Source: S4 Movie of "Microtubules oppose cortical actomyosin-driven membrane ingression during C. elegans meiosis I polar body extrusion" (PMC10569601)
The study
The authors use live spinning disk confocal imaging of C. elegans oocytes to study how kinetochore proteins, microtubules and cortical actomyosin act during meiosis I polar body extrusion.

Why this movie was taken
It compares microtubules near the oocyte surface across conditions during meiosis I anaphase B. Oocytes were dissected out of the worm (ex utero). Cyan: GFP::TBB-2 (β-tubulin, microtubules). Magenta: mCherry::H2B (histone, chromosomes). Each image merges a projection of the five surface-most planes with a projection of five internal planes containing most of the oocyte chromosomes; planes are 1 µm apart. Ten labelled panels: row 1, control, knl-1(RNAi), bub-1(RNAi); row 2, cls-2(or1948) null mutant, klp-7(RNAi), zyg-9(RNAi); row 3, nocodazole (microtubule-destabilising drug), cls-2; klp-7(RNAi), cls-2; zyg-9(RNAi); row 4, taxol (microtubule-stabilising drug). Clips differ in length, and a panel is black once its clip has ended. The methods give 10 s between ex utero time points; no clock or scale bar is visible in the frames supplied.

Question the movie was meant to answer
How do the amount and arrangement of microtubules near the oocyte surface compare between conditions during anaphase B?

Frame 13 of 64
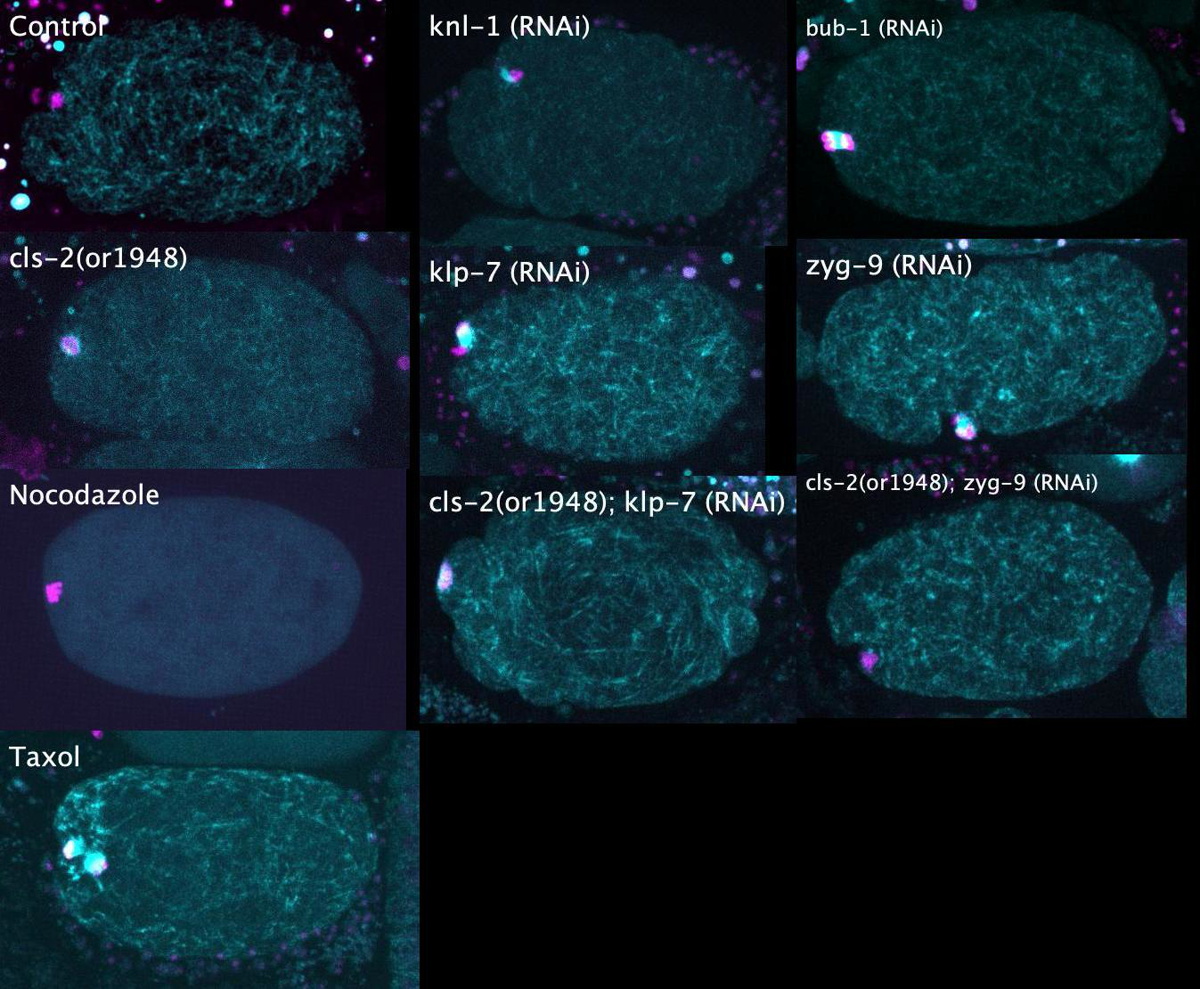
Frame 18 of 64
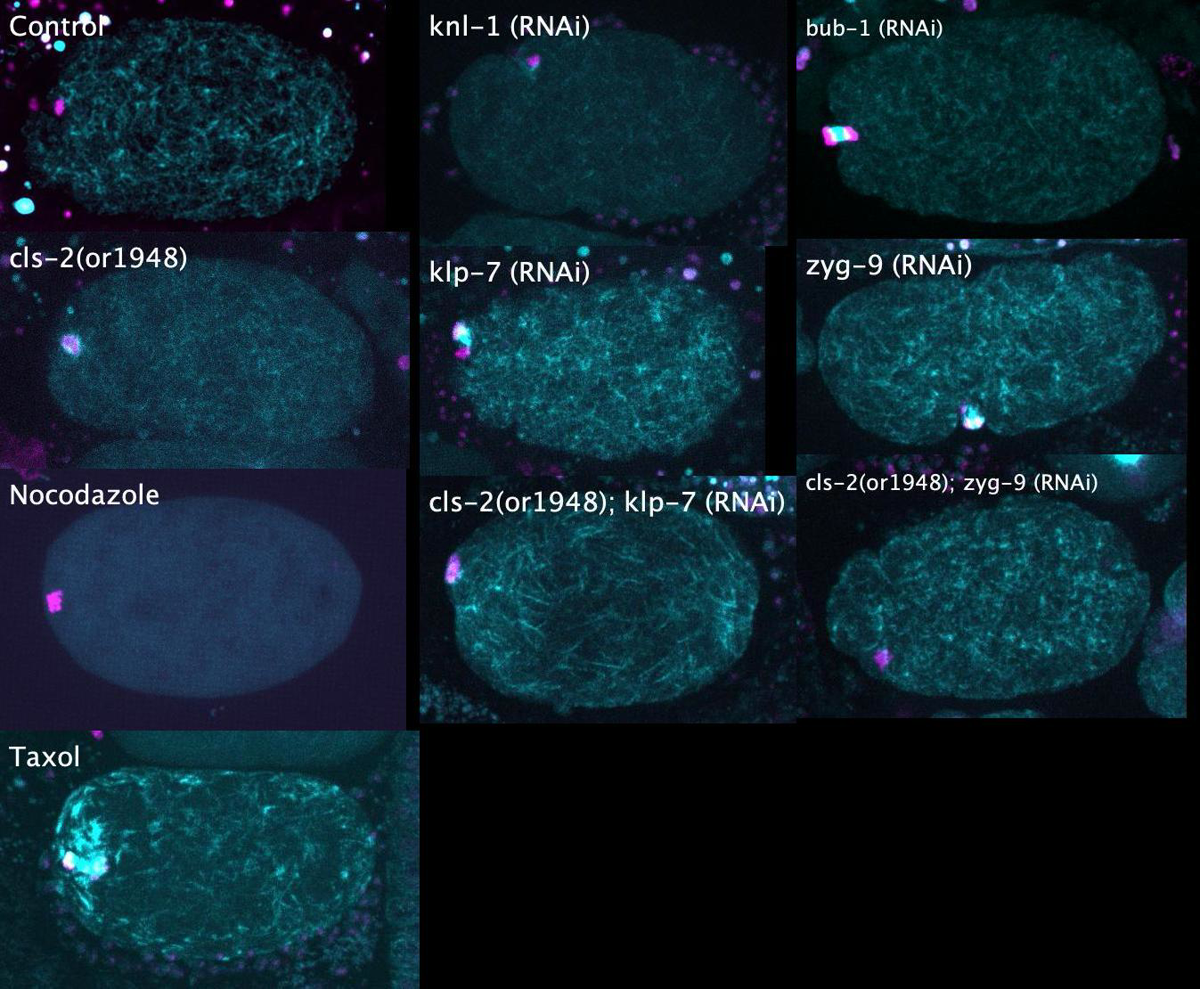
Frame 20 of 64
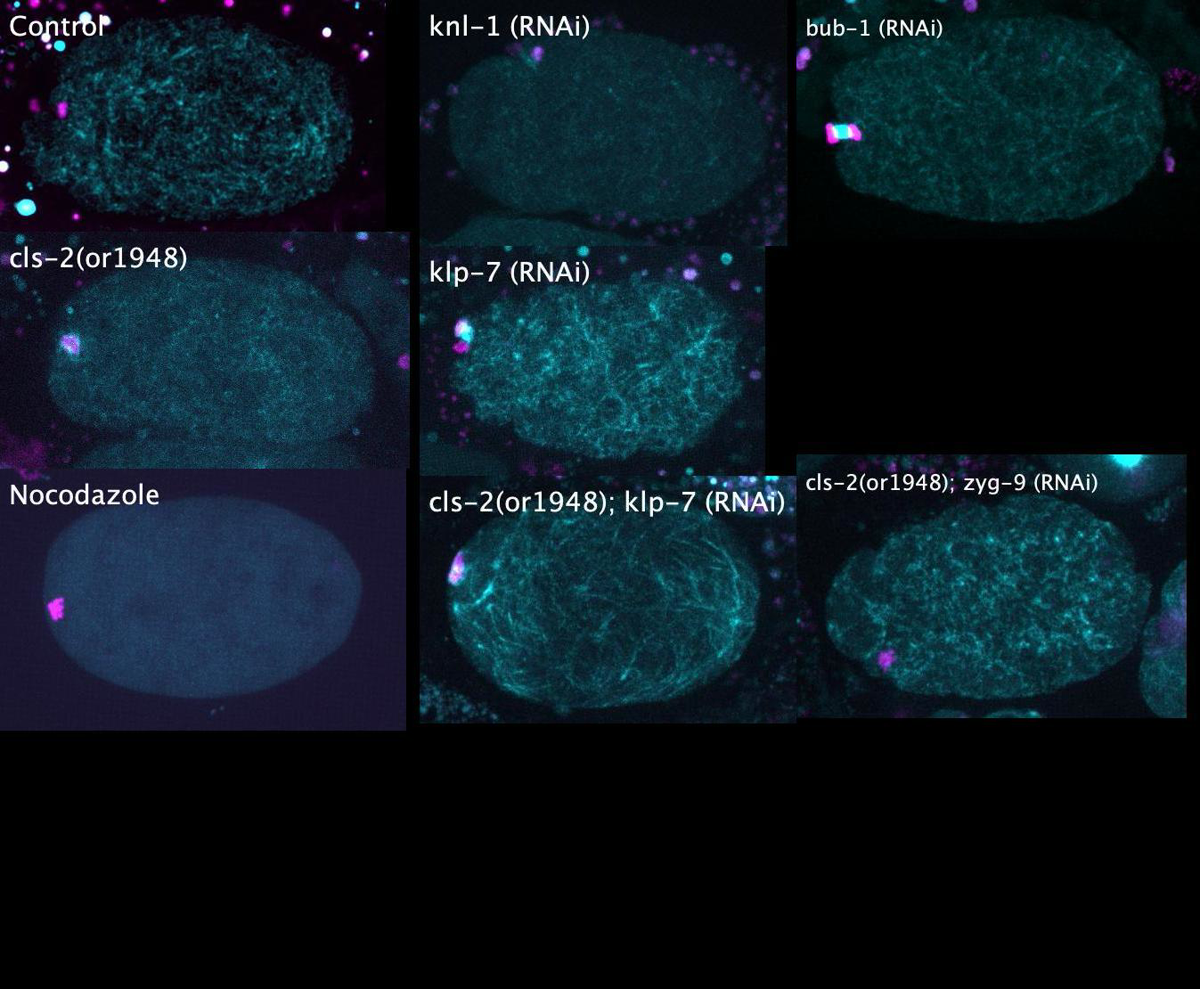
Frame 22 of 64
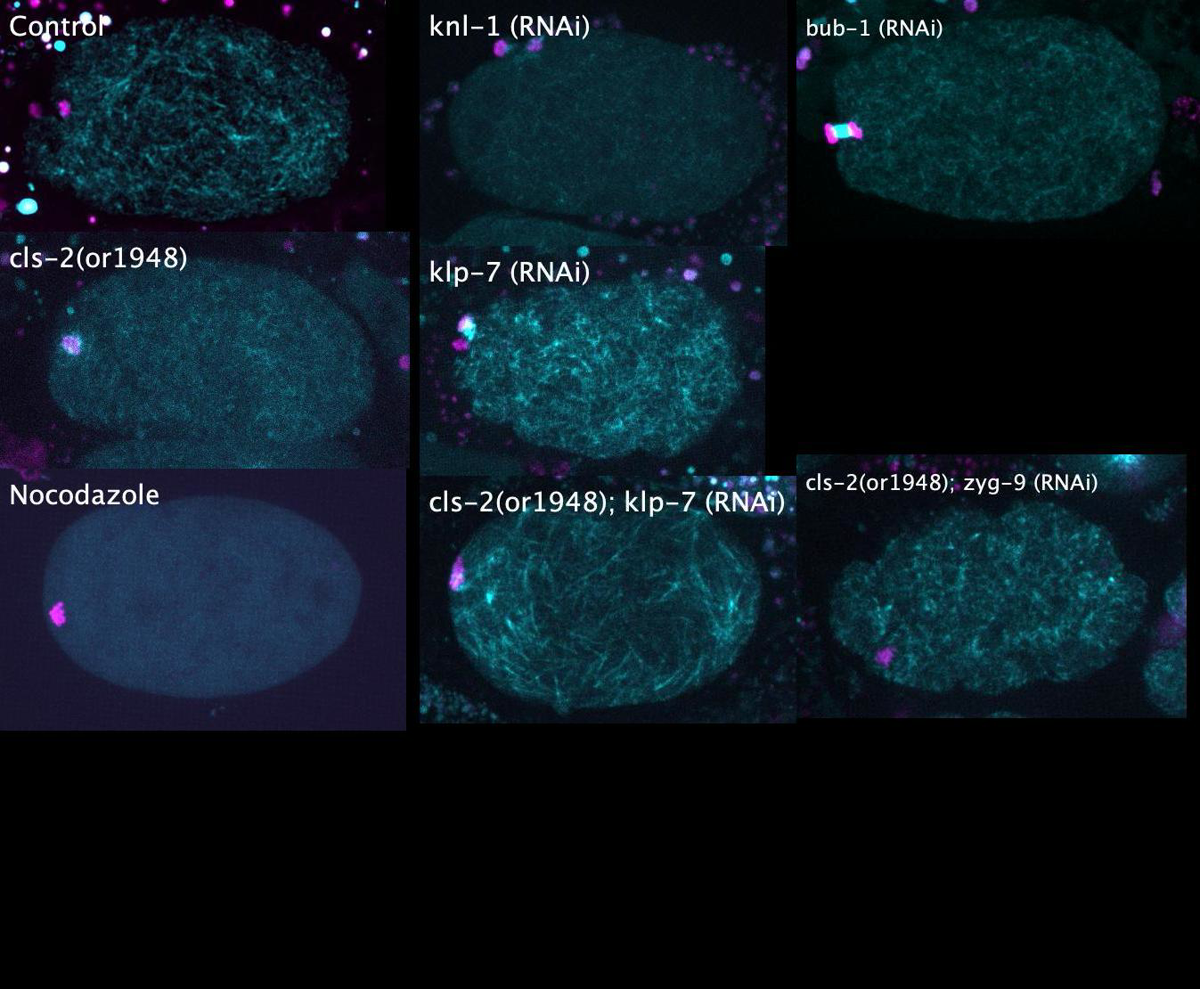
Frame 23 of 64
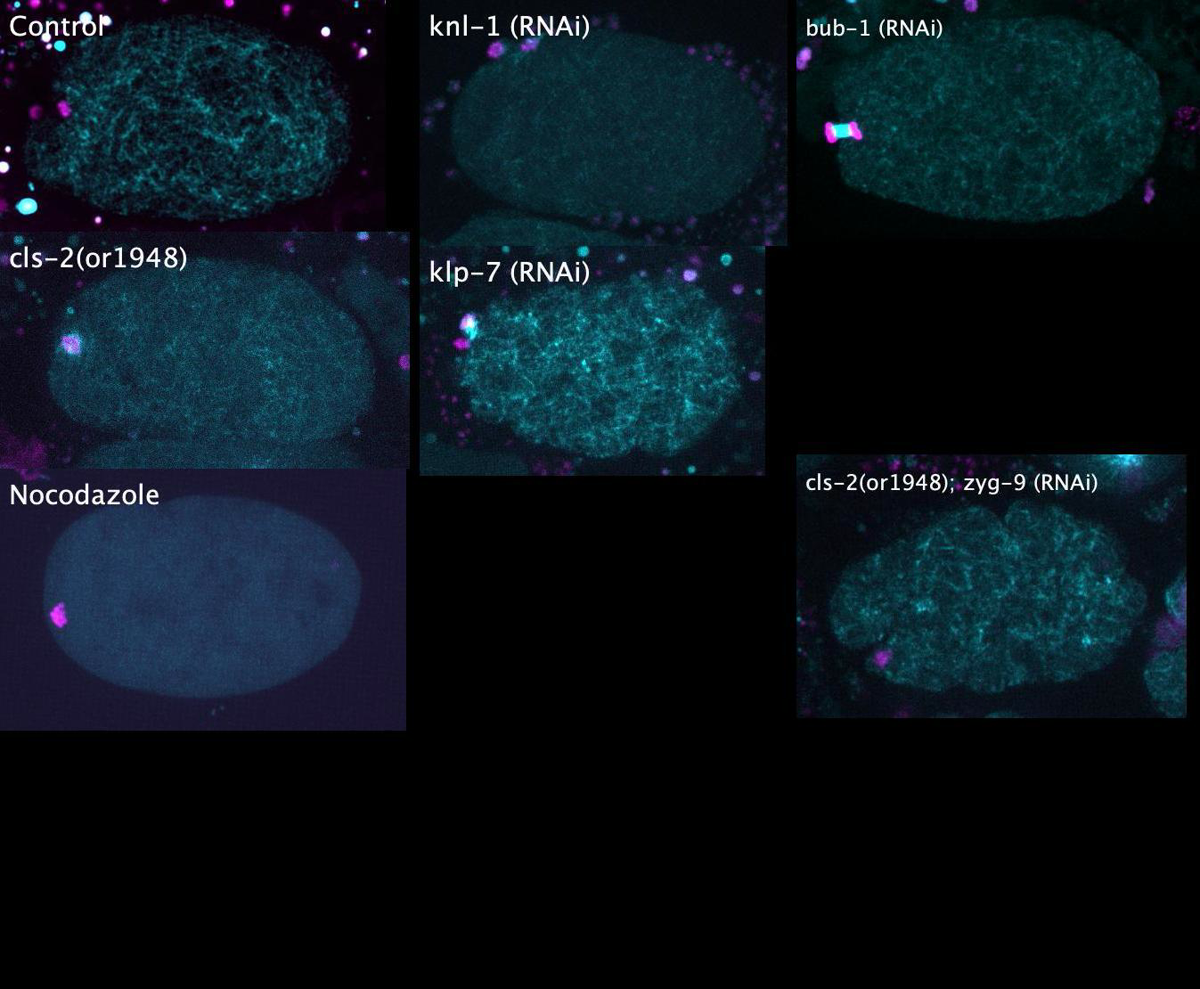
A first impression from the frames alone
Long bundles pass from a whorl to straight arrays to polar arcs around a depleted middle. Frames: bundles curve concentrically around the mid-surface by about frames 9-13, straighten near frames 14-17, then form dense arcs toward both ends with a sparse centre by frames 19-22. Inference: this ordered sequence looks like collective alignment by a vortical flow that then changes geometry, not independent turnover. Established: streaming in these meiotic oocytes depends on microtubules and kinesin-1 (PMC11288632). Long, stable bundles may feed back on the flow. Loss of central filaments from the imaged depth is an alternative.

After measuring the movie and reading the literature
Slow swirl of microtubules fades in one oocyte
In one worm egg cell lacking CLASP and depleted of kinesin-13, long surface microtubules lay in a ring that seemed to turn slowly for about two minutes, then became less ordered and thinned out in the middle.

What could not be tested comes first. The movie has one cls-2; klp-7 oocyte, no granule marker, no z-stack and no kinesin-1 or myosin removal. Whether flow aligns the bundles is therefore untested, and every statement below is about this one cell.

During meiosis the worm oocyte carries a layer of microtubules beneath its surface. The first reader saw long bundles pass from a whorl to straight arrays to arcs at the two ends.

The whorl is there. Alignment along the outline averaged 0.32 in frames 9-13 and 0.16 in frames 19-22; its best five-frame mean, 0.34, is the highest of 8 panels. It starts by about frame 3-7. The straight stage is weak and overlaps the last. The centre does thin late (contrast relative to the edge 0.80 to 0.63), but it was also dim in frames 1-4 and only the left end gains contrast. This is a gradual decline, not three clean stages.

Does anything flow? Frame-to-frame tracking gave no consistent circulation. Averaging over intervals then showed an anticlockwise drift in the first 12 intervals: 89% of windows, 6 of 6 sectors, 11 of 12 intervals against 5 of 9 later. Dark gaps and bright bundles move the same way early, and the inner part turns faster than the rim.

Several results weaken this. Early versus late drift is p=0.07. Scrambled frame pairs also leaned negative, 9 of 13. The drift fails by interval 12 while the whorl persists in frame 13. Displacement did not double over two intervals. Control and cls-2; zyg-9 lean the same way without a strong whorl, and klp-7 alone drifts the other way late. The cls-2 oocyte shows neither whorl nor drift, but tracking was never validated on its faint microtubules. Circulation is thus the leading explanation at about 40%, not a demonstrated one.

Cortical myosin in another double-mutant oocyte does not rotate, which argues against a myosin-driven flow without excluding it. The outline shrinks 8% and lobes relax as the centre thins, so shape or depth may explain the late stage.

The source passages and figures examined report microtubule amount, not orientation; Fig 9D shows late peripheral bundles and no clear whorl. Streaming that needs microtubules and kinesin-1 and grows after KLP-7 depletion is known, and CLS-2 is said to be needed for it. What remains new is a time course of microtubule orientation in one cell, worth repeating with granule imaging in several cls-2 and cls-2; klp-7 oocytes.

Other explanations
1. Curved-surface geometry: filaments near the rim of a curved cap look tangential. About 25%. FOR: S is above zero in all 8 panels, and high in taxol (mean 0.20), which has long bundles but no coherent swirl. AGAINST: it does not by itself predict the decline or same-sense drift.

2. Shape change or imaging depth. About 20% for the sequence and about 50% for the late sparse centre. FOR: the outline shrinks from about 56,100 to 51,500 px (8%) between frames 13 and 21, and lobes at both ends disappear by frames 18-20; merged internal planes may add end-on cortex to the polar arcs (inference). AGAINST: a deeper slab should enlarge the outline as the centre dims, and here it shrinks; in klp-7 the outline also shrinks while the centre becomes relatively brighter. Not excluded without z-stacks.

3. Independent turnover without flow. About 10%. FOR: zero-lag correlation falls 0.33 to 0.13 within three frames, and lag-2 drift did not double. AGAINST: sustained common orientation.

4. Myosin-driven surface flow. About 5%. AGAINST: in 1 other double-mutant oocyte NMY-2 showed no net rotation (-0.04 to +0.22 px per block). Different cell, so not decisive.

Separate risk that the drift itself is tracking bias: about 30%. FOR: control and cls-2; zyg-9 lean the same way; scrambled pairs were negative 9 of 13. AGAINST: synthetic shifts and rotations were recovered 100% in the 6 panels tested, scrambled pairs lean positive in control, and klp-7 gives the opposite sign.

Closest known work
Nearest paper opened: PMC11288632 (passages). Meiotic streaming needs microtubules and kinesin-1; klp-7(RNAi) increases movement of sperm contents, including circular short-axis and long-axis courses; movement rises at anaphase onset. Same: kinesin-13 loss, more cortical microtubules, circulating flow. Differs: in utero, no cls-2 mutant, tracks sperm contents, not microtubule orientation. Left as new: only the time course of filament orientation and weak drift in 1 cls-2; klp-7 oocyte.

PMC7571700 (opened): states CLS-2 was earlier shown to be required for cytoplasmic streaming and yolk packing; it had not found changed cortical microtubules in cls-2. No double mutant in the passages returned.

Kimura et al. 2017 (not opened, not returned by; known here through PMC11288632): reticulons needed for streaming; katanin depletion increases cortical microtubules and streaming. From recall only, it may describe flow-coupled collective alignment and reversals, which would leave less as new.

PMC6338466 (abstract only): simulated motor-driven microtubule streaming. PMC10569601 (source, opened): amount, not orientation.

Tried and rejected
Single-interval fields and ring averages first gave no consistent circulation (mean tangential values mixed in sign); averaging over intervals brought out the drift, an analysis chosen after that null. Lag 2 did not double the displacement (-1.34 versus -1.29 px), so the speed is uncertain. Lag-9 scrambled pairs: mean -0.85, 9 of 13 negative, SD 2.05, too noisy to serve as a clean null. Three clean stages rejected: S declines gradually, straightening is weak and overlaps central thinning. Simple deeper-focus drift disfavoured because the outline shrinks. No synthetic-shift control for cls-2 or bub-1. A check failed on a code error and was rerun as a check.

